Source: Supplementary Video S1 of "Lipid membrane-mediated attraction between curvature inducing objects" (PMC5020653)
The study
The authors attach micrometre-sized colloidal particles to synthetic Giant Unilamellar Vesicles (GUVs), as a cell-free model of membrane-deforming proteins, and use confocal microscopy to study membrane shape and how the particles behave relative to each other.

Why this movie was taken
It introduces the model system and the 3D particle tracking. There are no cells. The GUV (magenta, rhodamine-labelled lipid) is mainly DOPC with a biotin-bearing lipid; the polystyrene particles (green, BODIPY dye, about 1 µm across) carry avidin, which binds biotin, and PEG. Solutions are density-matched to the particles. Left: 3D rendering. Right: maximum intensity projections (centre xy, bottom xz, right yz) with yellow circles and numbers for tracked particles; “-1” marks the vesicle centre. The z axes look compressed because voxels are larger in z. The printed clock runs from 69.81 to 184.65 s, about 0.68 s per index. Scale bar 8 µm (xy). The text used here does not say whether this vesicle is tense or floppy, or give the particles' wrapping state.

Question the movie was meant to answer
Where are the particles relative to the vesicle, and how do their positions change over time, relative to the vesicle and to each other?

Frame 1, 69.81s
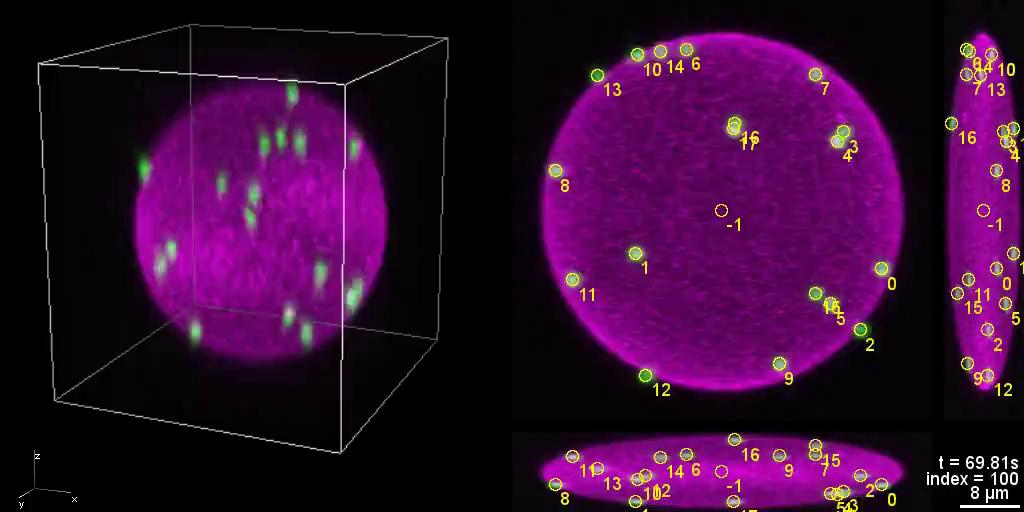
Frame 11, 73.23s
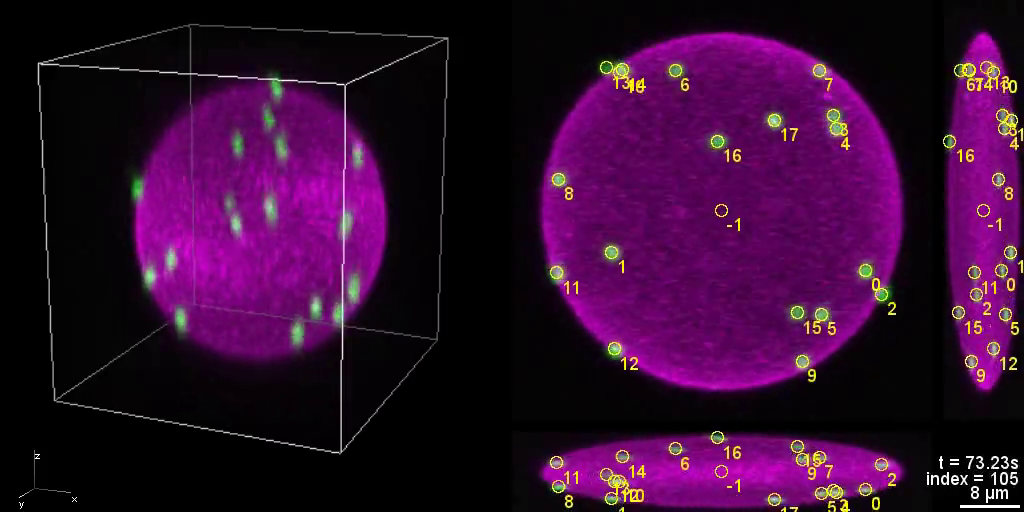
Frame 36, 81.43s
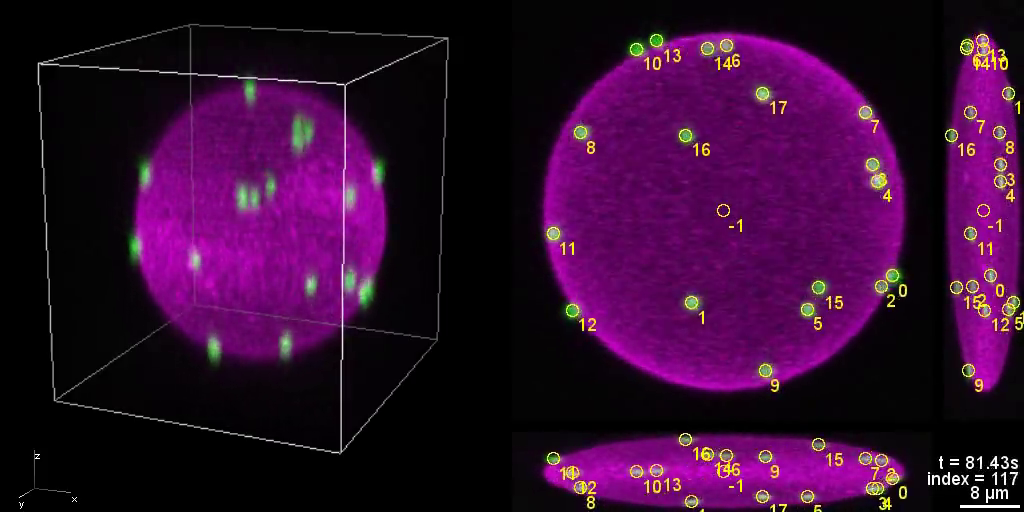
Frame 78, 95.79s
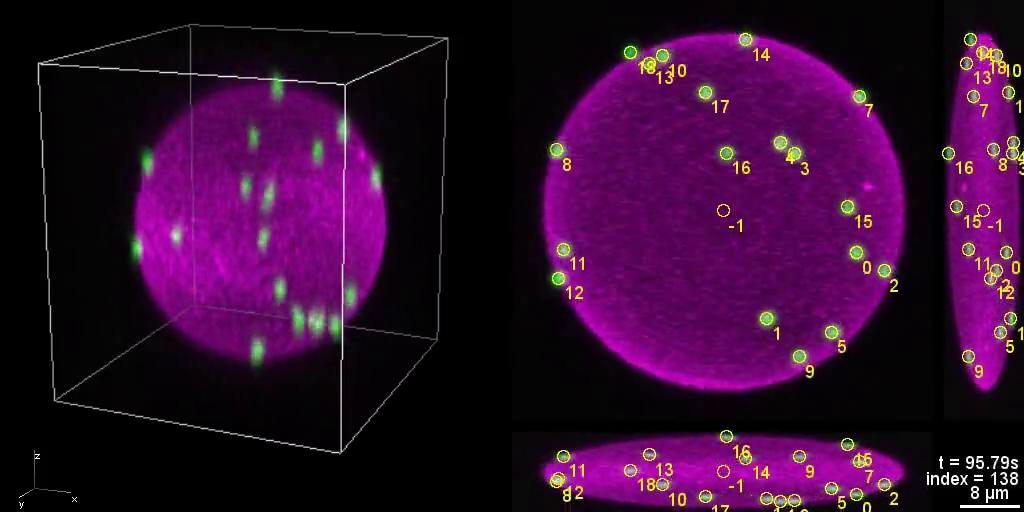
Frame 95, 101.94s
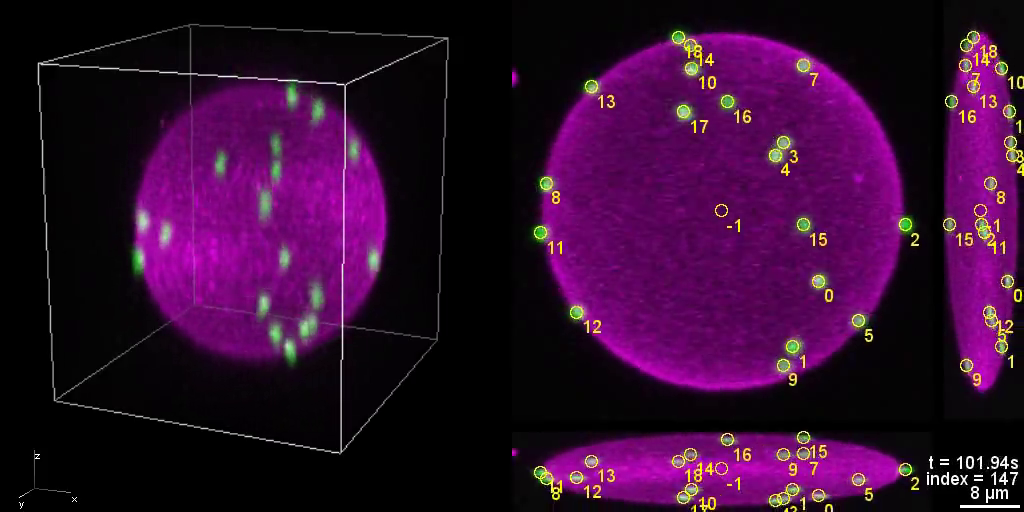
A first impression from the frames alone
One bead pair is held at a nearly fixed separation while free to turn and travel. Seen: 3 and 4 stay together for the whole 115 s, at about 2.3 µm by the printed bar once curvature is allowed for (about 1.4 apparent bead widths). Their axis swings repeatedly by 50-200 degrees. Inference: with the roughly 1 µm²/s mobility in the notes, two beads constrained only in distance should turn by tens of degrees per 0.68 s step, so the observed turning needs little extra friction. The coupling acts on separation but hardly on orientation. A shallow attraction should allow visible excursions over 115 s. None appears, which suggests a deep, narrow attraction (possibly membrane-mediated) or an unseen link. The pair was already formed when the movie starts.

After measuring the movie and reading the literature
Bead pair glued by lipid tumbles on vesicle
One pair of beads on this model membrane keeps one spacing for the whole film while turning freely; there is extra membrane signal between the two, so they are most likely glued by a scrap of lipid, a nuisance the authors already describe, and the printed scale bar makes the spacing look almost twice its real size.

Limits first: this is one pair on one vesicle, its wrapping state could not be resolved, and cause was not tested.

Beads 3 and 4 are a real, lasting pair. They were measured at 164 of 169 unique time points and never part. No other two tracks stay close for more than four points. Away from the equator the spacing is 16.9 px, SD 0.87; pixel rounding alone could give a rigid rod 0.84. The first points, near the equator, read shorter and noisier (15.2 px, SD 1.19), where the geometry is worst. No true fluctuation is demonstrated.

The absolute spacing needs correcting. The printed bar gives 2.24 um, but also makes 0.98 um beads 1.76 um wide and lets them diffuse at 1.4 um2/s, over three times the free-water limit. Beads in Videos S2 and S3 measure 1.06 and 0.93 um. The bar overstates length about 1.7- to 2-fold, so the beads are about 1.1-1.4 um apart, nearly touching. The first reader's 2.3 um and 1 um2/s carry this error.

The axis turns freely, losing its direction in about three steps. The rate, near 0.3 rad2/s, is about half that predicted for two independent beads (0.56), so some extra friction is present.

The published reversible attraction does not hold a pair this way: simulated from Fig 3e, 0 of 400 pairs last 115 s and the spread is 0.25 um, though the mean spacing near its 1.3 um minimum agrees. The first reader was right to suspect either a deep well or an unseen link. The pixels favour the link. Midway between the beads the membrane signal is 30.0 +/- 2.0 above background, against about 8.6 expected from two single same-face beads, while the bead channel there adds up as expected (116 against 112). An earlier, poorly matched control was inconclusive, and beads 3 and 4 themselves carry no extra membrane signal.

The paper describes just this: small lipid vesicles that glue beads irreversibly (Fig 3a-c), with a permanent dimer and its bright lipid spot in Fig S3d,e. A synthesis dimer is the main rival but does not predict the membrane spot. A deep membrane-made well remains possible, not needed.

Verdict: observation confirmed, micrometre values wrong, interpretation half right. The kind of event is in the source paper; what is left is an unremarked bridged pair in the showcase movie and a warning about its scale bar.

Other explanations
(1) Dimer left from particle synthesis (Fig S2 caption): explains fixed spacing, not the midpoint membrane excess. Spacing alone cannot decide: the bridged dimer in Fig S3d is also only about 1.05 um apart by eye. 12%.
(2) The paper's reversible well: mean spacing near the 1.3 um minimum (Figs 3e, 4a) counts for it. Against: simulated with the stronger floppy curve (read by eye) the bound SD is 0.25 um, median escape beyond 2.5 um 3.6-8.5 s, and 0 of 400 pairs last 115 s; observed SD is 0.06-0.08 um including error. 4%.
(3) Deep, narrow membrane-mediated attraction (first reader): compatible with spacing and lifetime, and a shared membrane deformation could add midpoint signal. But nothing requires it, the wrapping state is unresolved, and many equatorial beads sit outside the membrane peak (180-190 v about 176 px), suggesting non-wrapped beads. 8%.
(4) Other direct sticking: 5%.
(5) Label swaps, tracking artefact or chance projection: about 1%; two separate beads seen in crops and no other pair behaves this way.

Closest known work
Nearest: PMC5020653 (source, opened): lipid-bridged permanent dimers (Fig 3a-c, S3d,e). Same phenomenon. Left as new: only this unremarked example, with spacing and turning statistics. PMC10214445 (passages opened): ready-made dumbbells of two 0.98 um polystyrene spheres on GUVs; passages read concern wrapping, not in-plane turning. PMC11363220 (passages opened): two non-adhering spheres between a deflated GUV and a substrate attract with 0.2 pN and 'once in touch, do not separate spontaneously again'; a membrane-made lasting contact in a different geometry. Koltover and Ramos known only through the source text. Erratum PMC5116775 not in the open collection, so whether it corrects the scale is unknown.

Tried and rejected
Nearest-neighbour linking lost the pair to beads 7 and 16; replaced by set-cover ring detection; a slower version gave no output. Wrapping state from xz ring height: pair and same-face beads agree within about 1 z px at radii 70-115; the pooled offset of about -0.6 z px is fit-dependent and not used. Membrane signal inside beads: no difference. Accidental-overlap control: too few and mixed faces, replaced by the same-face single-bead control. Gap size as evidence for a bridge: dropped after Fig S3d showed a bridged dimer at about one diameter. Fig 1a axis as calibration: perspective and unclear crop, not used.

